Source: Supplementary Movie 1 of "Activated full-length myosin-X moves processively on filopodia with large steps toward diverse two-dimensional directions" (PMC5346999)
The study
The authors purify a bovine full-length myosin-X with a leucine zipper added at the end of its tail to help two heavy chains pair (M10FullLZ), label it with quantum dots (Qdots), and use single-molecule TIRF microscopy to study its behaviour on single actin filaments and on the actin of extracted cells.

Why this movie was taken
To look at the motor on cellular actin. MEF3T3 cells, transfected with cdc42 to induce filopodia, were stripped of membrane with Triton X-100 and stained with Alexa Fluor 568 phalloidin, which labels actin. M10FullLZ-Qdot was added, unbound material washed off, and buffer with 2 µM ATP applied; the assay solution contains PI(3,4,5)P3 to activate the motor. Single greyscale panel: small bright spots are presumably Qdots and the fainter cell-shaped signal presumably stained actin, though the legend does not assign them. Captured at 33.3 fps, played 5 times faster. The first second is shown at camera gain 1000, the rest at 200, so the brightness change is a setting. A clock is printed; no scale bar is given.

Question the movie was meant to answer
Do the labelled motors move on the actin of demembranated cells and, if so, where and how?

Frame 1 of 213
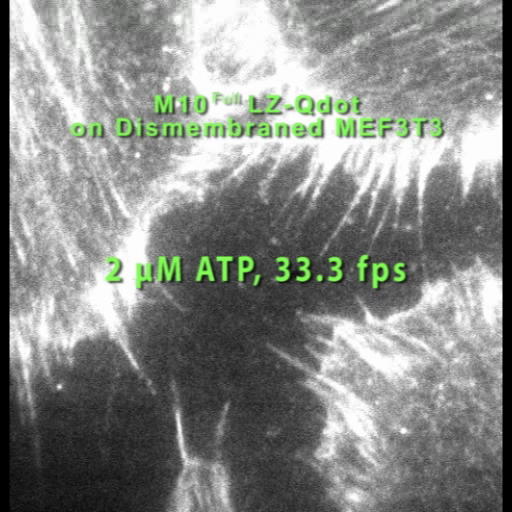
The actin skeletons of several MEF3T3 fibroblasts face one another across bare glass, preserved after detergent removed their membranes. Stress fibres run through the cell bodies, dense actin lines the margins, and slender spikes, probably the filopodia promoted by cdc42, reach into the gap, including two from the small cell process below it. In other work, filopodial filaments are bundled in parallel with barbed ends at the tip, whereas stress fibres often have mixed polarity. Myosin-X walks toward barbed ends, so a filopodium should act as a one-way track outward.

In living cells, PI(3,4,5)P3 binding to the tail is thought to open the folded, inhibited motor and favour pairing of its heavy chains. Here the lipid is supplied in the assay solution and the leucine zipper helps hold the pair together. With no membrane, and with phalloidin stabilising the filaments, treadmilling or membrane-driven flow should contribute little, so directed Qdot travel would point to the motor. At 2 µM, ATP binding probably limits stepping, slowing each run.

For now the frame shows mainly the tracks, made vivid by the high gain. A few compact spots, presumably Qdots, lie on actin and on apparently bare glass; one frame cannot tell walking motors from stuck ones.

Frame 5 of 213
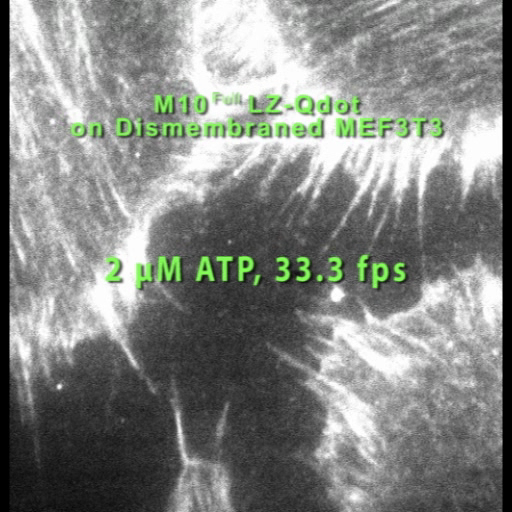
The actin tracks hold still while Qdot signals come and go around them, which fits motors or bare Qdots binding, detaching or blinking rather than walking. Filopodia and stress fibres keep their shape and position, as expected for phalloidin-stabilised actin without a membrane.

The clearest newcomer is a large, intense spot just off the spiky margin of the cell across the gap. It appears abruptly, with no visible approach along a filopodium, and then stays put. It lies on seemingly bare glass, so it is probably a Qdot cluster stuck nonspecifically, although an actin filament too faint to see cannot be excluded. A smaller spot beside the short spikes nearby shows only briefly, and the one over that cell's body disappears. Brief binding, diffusion through the thin TIRF field or Qdot blinking could each explain these. The spot on glass below the opposite cell never moves, so it is probably stuck. No outward run is evident yet.

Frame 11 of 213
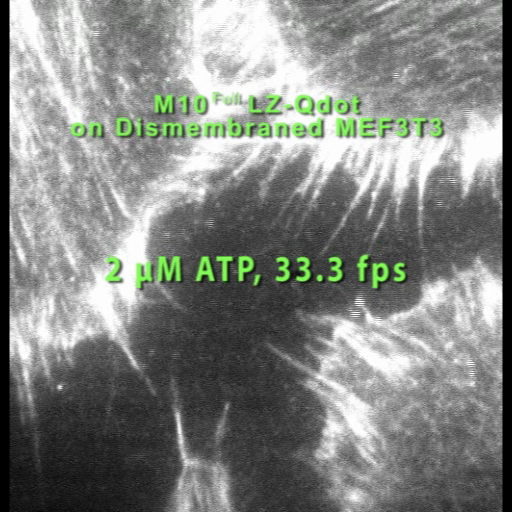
The large Qdot cluster beside the spiky margin of the lower cell has come loose and is probably diffusing, so my earlier reading that it was stuck to the glass was wrong, or held only briefly. It stays put at first, then dims and gives way to fainter, paired signals shifted toward a short spike at the cell edge. The striped, doubled look comes from interlaced video, which can record two moments in one frame, so it need not mean that the cluster split. Abrupt jumps across apparently bare glass suit a freed or loosely tethered particle better than a motor stepping along actin at limiting ATP.

Other Qdots flash briefly over the gap and cell bodies, consistent with diffusion through the TIRF field, short-lived binding or blinking. The spot on glass below the opposite cell remains fixed, and the filopodia and stress fibres do not move. No sustained run along a filopodium is visible yet.

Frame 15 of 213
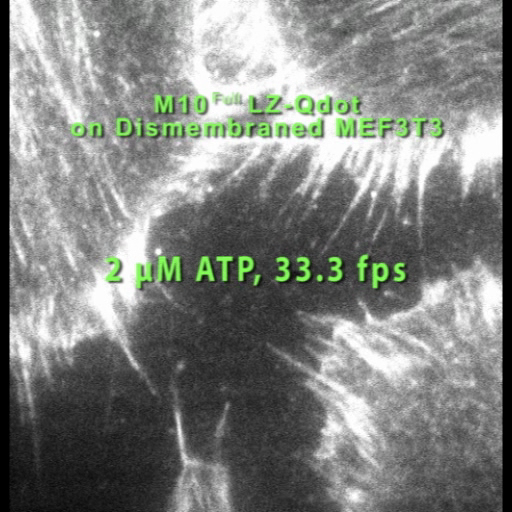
The Qdots keep exchanging on and around the fixed actin, but one holds its place on the shaft of a filopodium hanging from the upper cell margin throughout the interval. That is what a bound myosin-X would look like, waiting for scarce ATP or stuck; a few steps of tens of nanometres could also go unresolved here.

The large cluster was not simply drifting away, as I suggested. It settles as one compact spot by the tip of a short spike on the lower cell, stays there, then vanishes abruptly, so transient capture or tethering followed by release is more likely. The Qdot on glass below the left cell also fades and disappears, through detachment or blinking, so it was not permanently fixed.

New spots appear abruptly beside the left cell's margin and just beyond the tip of the small process's spike. With no visible approach along actin, they probably arrived from solution. No outward run is established yet.

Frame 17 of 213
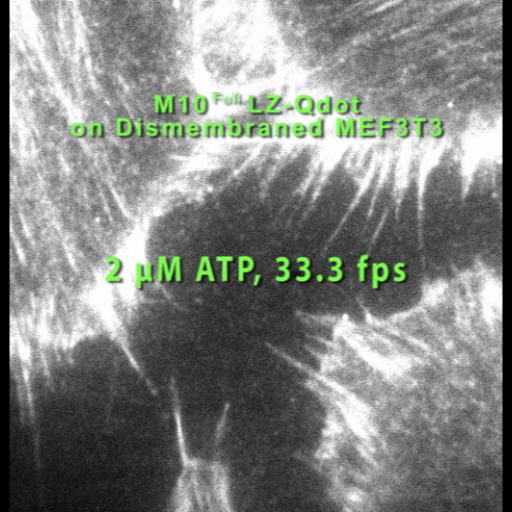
The Qdots keep exchanging over the actin, and the best candidate for a bound motor is now lost: the spot on the filopodium shaft below the upper cell margin vanishes between one frame and the next. It makes no visible move toward the tip, so it either let go where it was or its Qdot blinked off. The spots beside the left cell's margin and beyond the small process's spike vanish just as suddenly, which fits brief encounters better than stable attachment.

New Qdots appear just as abruptly, the clearest at the upper edge of the lower cell, where short spikes meet the cell body, and another over the upper cell's actin. Neither shows an approach path, so both probably bound from solution. Spots over the left cell change place between frames, but they cannot be linked as one walking motor. A small punctum at the cell margin above the gap stays fixed, perhaps a stuck Qdot or dense actin. Directed travel remains unproven.

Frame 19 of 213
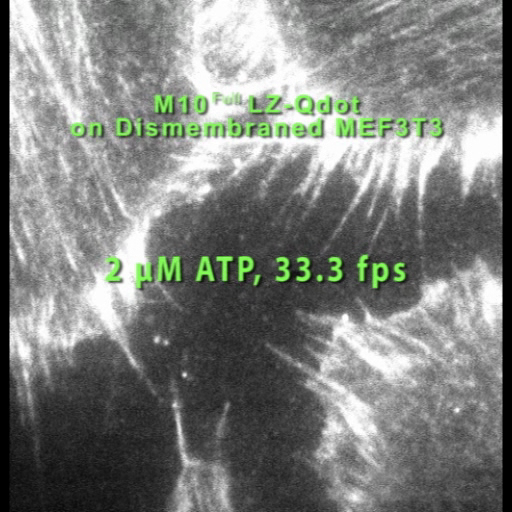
Myosin-X Qdots continue to sample the fixed actin from solution, and one now holds on for longer. The Qdot at the upper edge of the lower cell, where the short spikes meet the body, stays in place throughout, so it is bound or stuck there. At 2 µM ATP a motor could pause between steps, but this spot shows no progress outward along a spike.

Other encounters are much shorter. A large, intense spot flashes near a short spike of the lower cell and is gone by the next frame, much like the earlier cluster, though nothing shows it is the same particle. The Qdots over the upper and left cells also vanish. Then several appear together: a close pair on bare glass beside the left cell's spike, one just beyond the small process's longer spike, one on that spike's shaft and one over the lower cell. The shaft spot and the one beyond the tip appear simultaneously, so they are not one motor walking outward. Only the shaft spot is a plausible new motor on a filopodial track.

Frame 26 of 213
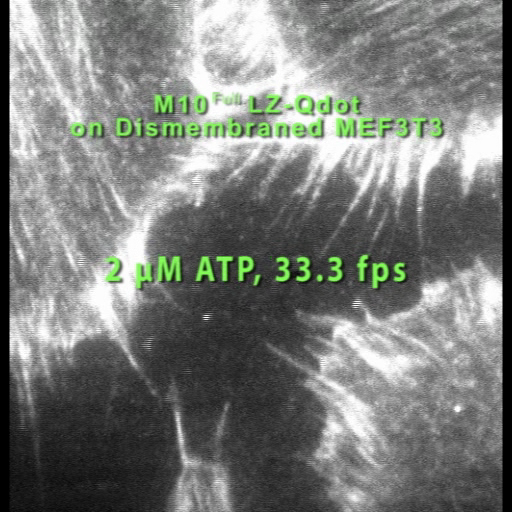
The longest-held Qdot is now one over the lower cell body: it stays in the same place throughout, so its myosin-X is bound without resolvable travel, whether stalled, waiting for ATP or stuck nonspecifically. The Qdot where the short spikes meet that cell, which I had singled out for its persistence, disappears almost immediately, as does the candidate on the small process's filopodium. Neither shows movement toward a tip first, so detachment or blinking ended both tracks.

A new punctum at the upper cell's margin stays put after it appears, while a spot on one of that cell's long filopodia emerges late and is the best fresh candidate for a motor on a one-way track. Qdots also keep reappearing around the lower cell's short spike, shifting slightly by the end. That could be repeated capture or one tethered particle wobbling. Flashes on bare glass favour arrivals from solution. Directed walking is still not established.

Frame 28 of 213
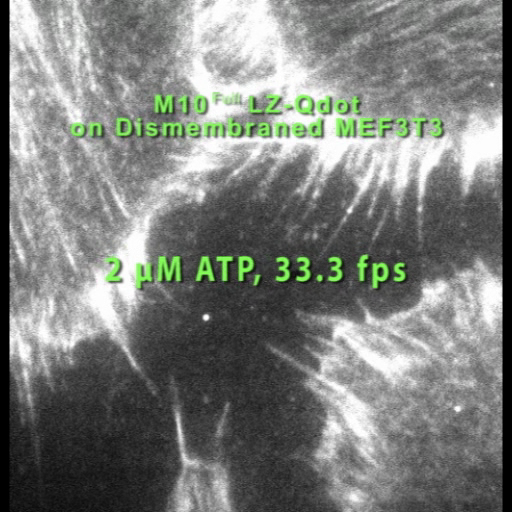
Myosin-X Qdots now occupy two of the upper cell's long filopodia, the best arrangement so far for testing outward transport. The candidate that emerged last time stays on its shaft, though fainter by the end, with no resolvable progress toward the tip. A second, compact Qdot appears partway along another long filopodium in the newest frame. It has no visible approach along the actin, so the motor probably landed there from solution, although its Qdot could also have blinked on. With scarce ATP and so few frames, a lack of travel does not yet show that either is stalled.

The Qdots over the lower cell body and on bare glass near the left cell's spike hold their places. The glass-bound one shows that persistence alone does not identify an actin-bound motor. By contrast, the Qdot beside the lower cell's short spike disappears, and a bright pair on glass beyond that cell's margin comes and goes, consistent with brief encounters or diffusion.

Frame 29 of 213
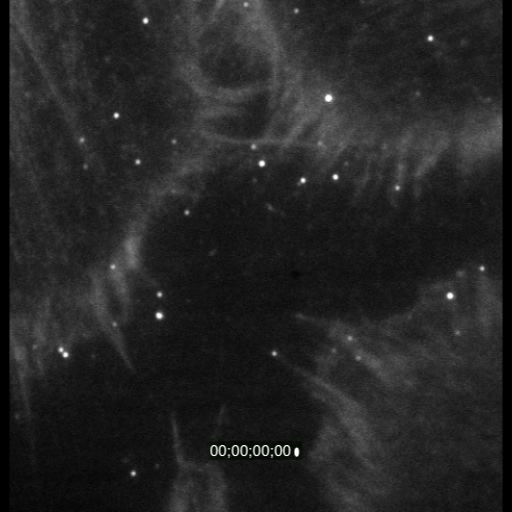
Myosin-X Qdots now stand out across the fixed actin, on the cell bodies, along the margins and on a few filopodia. The lower gain dims the actin and reveals Qdots that saturated actin could have hidden, so my earlier impression that few sat on dense actin was unreliable. Some may also be new arrivals, since the clock starts here and the cut may have skipped time. The filopodia look shorter because their thin distal actin falls below detection; phalloidin-stabilised bundles are unlikely to have retracted.

Neither earlier candidate on the upper cell's long filopodia can be followed across the cut, so their loss says nothing about walking or release. The better tracks now begin with a Qdot on one of that cell's filopodia, one near the left cell's thin spike, and one at the tip of the lower cell's longer spike. The tip Qdot sits where an outward-walking motor would end, but it could equally have landed there.

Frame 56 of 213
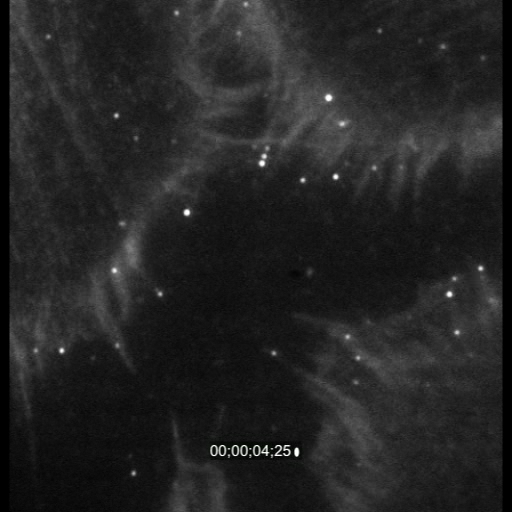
Several myosin-X motors now creep outward along actin, the first clear directed travel in the movie. Over nearly five seconds, the Qdot at the left cell's margin moves almost one Qdot-image width toward the base of the filopodia. Another, on a short filopodium at that cell's lower margin, goes about as far outward, and Qdots on the lower cell's other spike and near its upper margin advance about half a width. Qdots on bare glass stay within about a tenth of a width, so stage drift cannot explain this. Gradual creep is expected when scarce ATP makes steps rare: in vitro, a dimerised myosin-X fragment takes 31-nm steps, fewer than one per second at 1 µM ATP (PMC3777900).

The left cell's long filopodium carries two Qdots. One edges toward the tip and is lost, but the other appears farther out while the first is still present, so their positions are not one motor's run. The candidate on the upper cell's filopodium also edges outward before fading.

Other motors do not travel. The Qdot at the tip of the lower cell's longer spike and several near the upper margin hold their places, and newcomers beside a persistent Qdot there reflect separate arrivals or blinking. Streaked signals over bare glass fit diffusing Qdots, while the actin stays fixed.

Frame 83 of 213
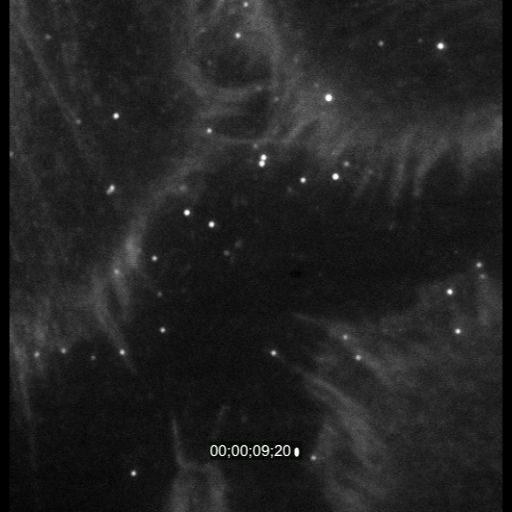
Myosin-X motors keep walking slowly outward in several places at once. Two Qdots at the left cell's lower margin and one near the lower cell's upper margin each advance about one Qdot-image width in five seconds. The left cell's margin Qdot dims but keeps moving, and Qdots on the lower cell's other spike and upper edge advance roughly half a width. Qdots on bare glass hold their positions. At 2 µM ATP, each head probably waits long for ATP, so slow progress along a parallel actin bundle is expected.

The left cell's long-filopodium Qdot behaves less evenly. It waits, then shifts nearly two widths toward the tip in under two seconds, with a weak signal visible at intermediate positions, then nearly stops again. That fits a short run, though dimming midway leaves replacement possible.

A second Qdot sits still at the base of a neighbouring filopodium for about two seconds, then one appears more than three widths farther out within half a second and soon vanishes. This is far faster than the creeping motors, so release and rebinding, or another Qdot landing, is likelier than walking.

The lower cell's spike-tip Qdot stays put. Over the left cell body, Qdots appear at scattered positions, more like separate landings than one path. New Qdots also settle on glass, so nonspecific sticking continues.

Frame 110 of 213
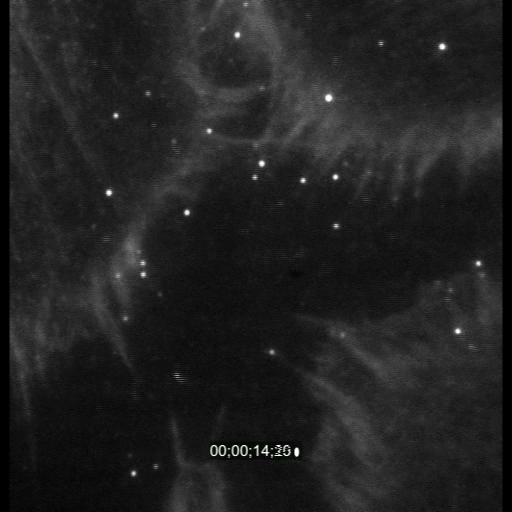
Myosin-X's outward progress is steady for some motors and interrupted for others over these five seconds. The walker on the left cell's long filopodium stops short of the tip, holds there for more than half the interval and then vanishes. It may have met an obstacle or a long wait for ATP before detaching, though its Qdot could simply have gone dark. A Qdot flashes briefly just beyond the tip of the neighbouring, shorter filopodium, with no approach along it, so it probably landed there.

The left cell's margin Qdot creeps on by nearly a Qdot-image width while a nearby glass-bound Qdot stays put. The Qdot on the lower cell's other spike moves almost as far toward the tip, and the one at the longer spike's tip begins to edge outward. Near that cell's right upper margin, the leading Qdot reaches the actin edge and stops while a follower advances behind it, so running out of track could end a walk.

Three Qdots line up beside the left cell's margin. The middle one shifts by nearly a width and then slows, while the outermost holds still, so they are separate arrivals rather than one motor's trail. Below the upper margin, one Qdot dims and recovers in place, showing that loss of signal need not mean release.

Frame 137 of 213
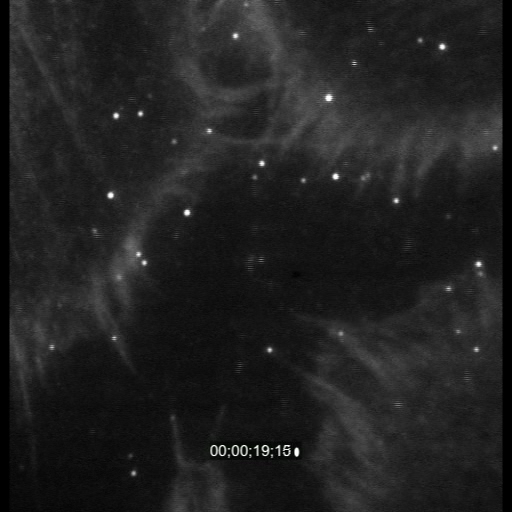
Several myosin-X Qdots now creep in different directions, each roughly along its local actin, while those on bare glass hold position. Drift would shift every spot together, so very slow stepping limited by scarce ATP is the better explanation. The left cell's margin Qdot continues toward the filopodia, and two over that cell's body advance most of a Qdot-image width along the line of its stress fibres, so travel is probably not confined to filopodia.

On the lower cell, both spike Qdots edge outward. The one at the longer spike's tip moves by most of a width, so it is not at a dead end: dim distal actin may continue beyond it.

Near the tip of an upper-cell filopodium, a Qdot brightens while moving outward by about half a width. Faint signals seen earlier on that filopodium lie on the same line and fit the same pace, so this is probably one blinking motor that walked there. Another Qdot advances outward on a neighbouring filopodium.

On the left cell's long filopodium, a Qdot appears early and then barely moves for about four seconds, so occupying a filopodium does not guarantee a run.

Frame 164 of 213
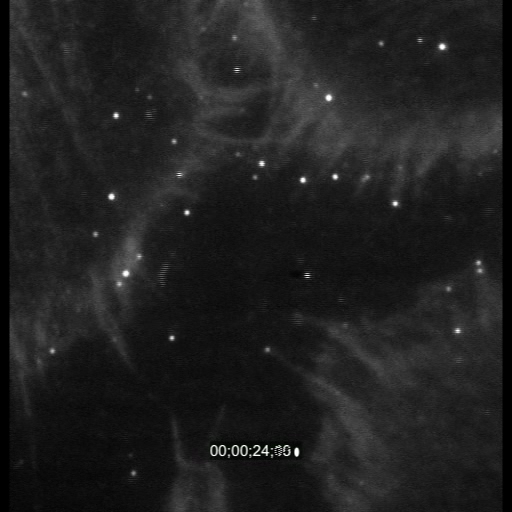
Myosin-X continues to creep along actin, and the same motors keep their headings. The left cell's margin Qdot moves more than one Qdot-image width toward the base of the filopodia, while the brighter one along that cell's stress fibre edges on only slightly. A recent arrival at its lower margin advances nearly a width outward. Qdots long held on the glass stay still, so the actin-aligned creep still fits ATP-limited stepping.

The Qdot near the upper filopodium's tip keeps moving outward, past the actin visible at this gain, so it is probably walking on a dim distal bundle. The lower cell's longer-spike Qdot also advances; its neighbour on the other spike fades out, through release or blinking. Near the right upper margin, the follower gains on the stopped leader.

The left cell's long-filopodium Qdot barely moves and is nearly lost by the end, more like a stalled or stuck motor. Beyond that filopodium's visible tip, a Qdot sits still for almost two seconds; another signal then appears about three widths farther out within half a second, sits still and vanishes. That is far too abrupt for these walkers, so release and rebinding or two landings are likelier. Another Qdot appears behind the margin walker and brightens, probably a new arrival.

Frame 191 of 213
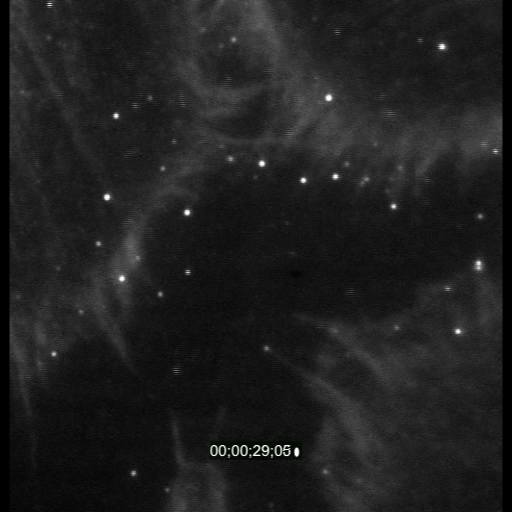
Myosin-X motors keep creeping outward, and two of them meet. Near the lower cell's right upper margin, the follower advances more than one Qdot-image width and closes on the leader, which has stayed at the actin edge. A motor that has run out of track could hold there while another arrives, although an obstacle or tight sticking would look the same. The Qdots near the upper filopodium's tip and at the left cell's lower margin each advance most of a width; the lower cell's longer-spike Qdot moves less.

The left cell's margin walker moves on toward the filopodia and is lost about halfway through. The brighter Qdot now prominent there is the newcomer behind it: it shifts abruptly, then holds for about four seconds. Two Qdots over that cell's body also wait and then change position abruptly, one going dark just before a signal appears slightly displaced. Such jumps could be release and rebinding or replacement as readily as stepping.

The left cell's long-filopodium Qdot is lost, by detachment or blinking. A Qdot newly arrived on apparently bare glass shifts one way, then drifts partly back, probably on a loose tether. Displacement alone therefore does not show walking; a sustained heading along actin is stronger evidence.

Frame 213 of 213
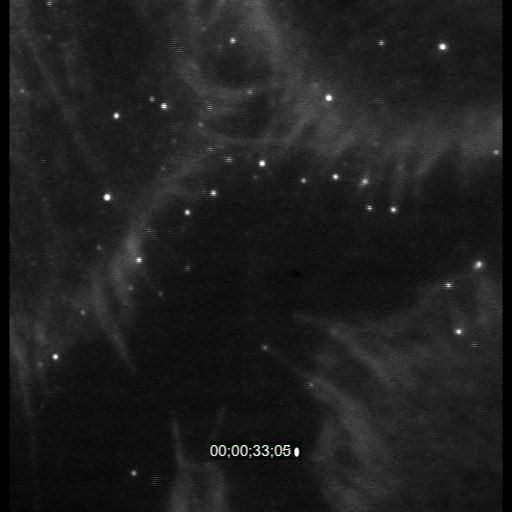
Myosin-X again advances slowly, some motors steadily and others after long waits. The upper filopodium's tip Qdot, the one beside it on a neighbouring filopodium and one at the left cell's lower margin each move outward by most of a Qdot-image width, as ATP-limited stepping would predict. A Qdot near the lower cell's upper margin moves again after about ten seconds with almost no progress. The longer-spike Qdot edges on.

The bright newcomer at the left cell's margin ends its wait with another abrupt shift, then dims and is lost; a fainter signal later appears ahead, either the same motor after blinking or a new arrival. The two Qdots that met at the lower cell's actin edge become one spot, through overlap or loss of one. The loosely held Qdot on glass drifts further back, while several others there stay fixed. A Qdot over the left cell brightens and then holds, so binding still does not guarantee travel.

Overall, the movie supports slow, mostly outward motion of many long-held motors on filopodia and at cell margins, and probably of a few over cell bodies, amid many stationary Qdots. It cannot show filament polarity or individual steps.

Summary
Myosin-X motors land on the stabilised actin of membrane-stripped fibroblasts; some walk slowly outward along it while others stay put. PI(3,4,5)P3 in the buffer should keep the motor unfolded, and scarce ATP should slow its steps. During the unclocked high-gain section (frames 1–28), Qdots mostly appear and vanish in place, through brief binding, diffusion or blinking; this section is too short to reveal such slow walking. The clock starts at frame 29, and creeping motors are present from then until the end at 33 s. In all, 27 of 64 long-lived Qdot tracks show a sustained displacement. Typical walkers move about a tenth of a Qdot-image width per second and cover two to four widths. With no scale bar, an image width of roughly 0.3 µm would make this about 30 nm per second, or one step per second. That would suit 2 µM ATP, since a dimerised fragment takes 31-nm steps, fewer than one per second, at 1 µM (PMC3777900). The actin stays fixed, and long-held Qdots on glass stay in place, which rules out stage drift. New arrivals continue throughout.

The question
Yes, some labelled motors move on demembranated actin, slowly and mostly outward, chiefly on filopodia and cell margins. The best evidence is continuous creep: at the left cell's lower margin (frames 29–213), along its upper margin toward the filopodia (29 to about 178), on both spikes of the lower cell, and on two filopodia of the upper cell. The left cell's long-filopodium Qdot (37–102) makes a shorter, uneven run. A few Qdots over cell bodies probably move along stress fibres. Abrupt jumps of several widths are more likely rebinding or replacement. Filament polarity is unseen and no ATP-free control is shown, so the movie cannot prove ATP dependence or resolve steps.

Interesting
1. Walkers differ in how they move. Many creep almost evenly, as frequent steps too small to resolve would look; others wait, such as one near the lower cell's upper margin that nearly stops for about 10 s. Obstacles, actin ends or weak tethering to glass seem likelier causes of such long waits than ATP binding, because neighbours keep moving. The pauses are fairly certain, the cause is not. Measuring pause lengths across ATP concentrations would help: waits for ATP should shorten.

2. At the lower cell's right upper margin, one motor stops at the actin edge by about 13 s and a second catches up with it, as if walkers collect where the track ends. Elsewhere, motors continue past the low-gain end of their filopodia, toward distal actin visible at high gain in frame 1. In living cells myosin-X concentrates at filopodial tips (PMC5077179). The movie hints that walking alone could begin this, but one pair is weak evidence; membrane or tip proteins may be needed to retain more. Longer movies with more ATP and labelled tip proteins would help.

3. Probable movement on stress fibres suggests that myosin-X does not require filopodial bundles. Confidence is moderate to low. In other work, it moves about twice as fast and runs more than twice as far on fascin bundles as on single filaments (PMC5025751). Comparing run frequency, speed and length on each structure, with polarity mapped by myosin S1 decoration, would test whether that preference holds here.

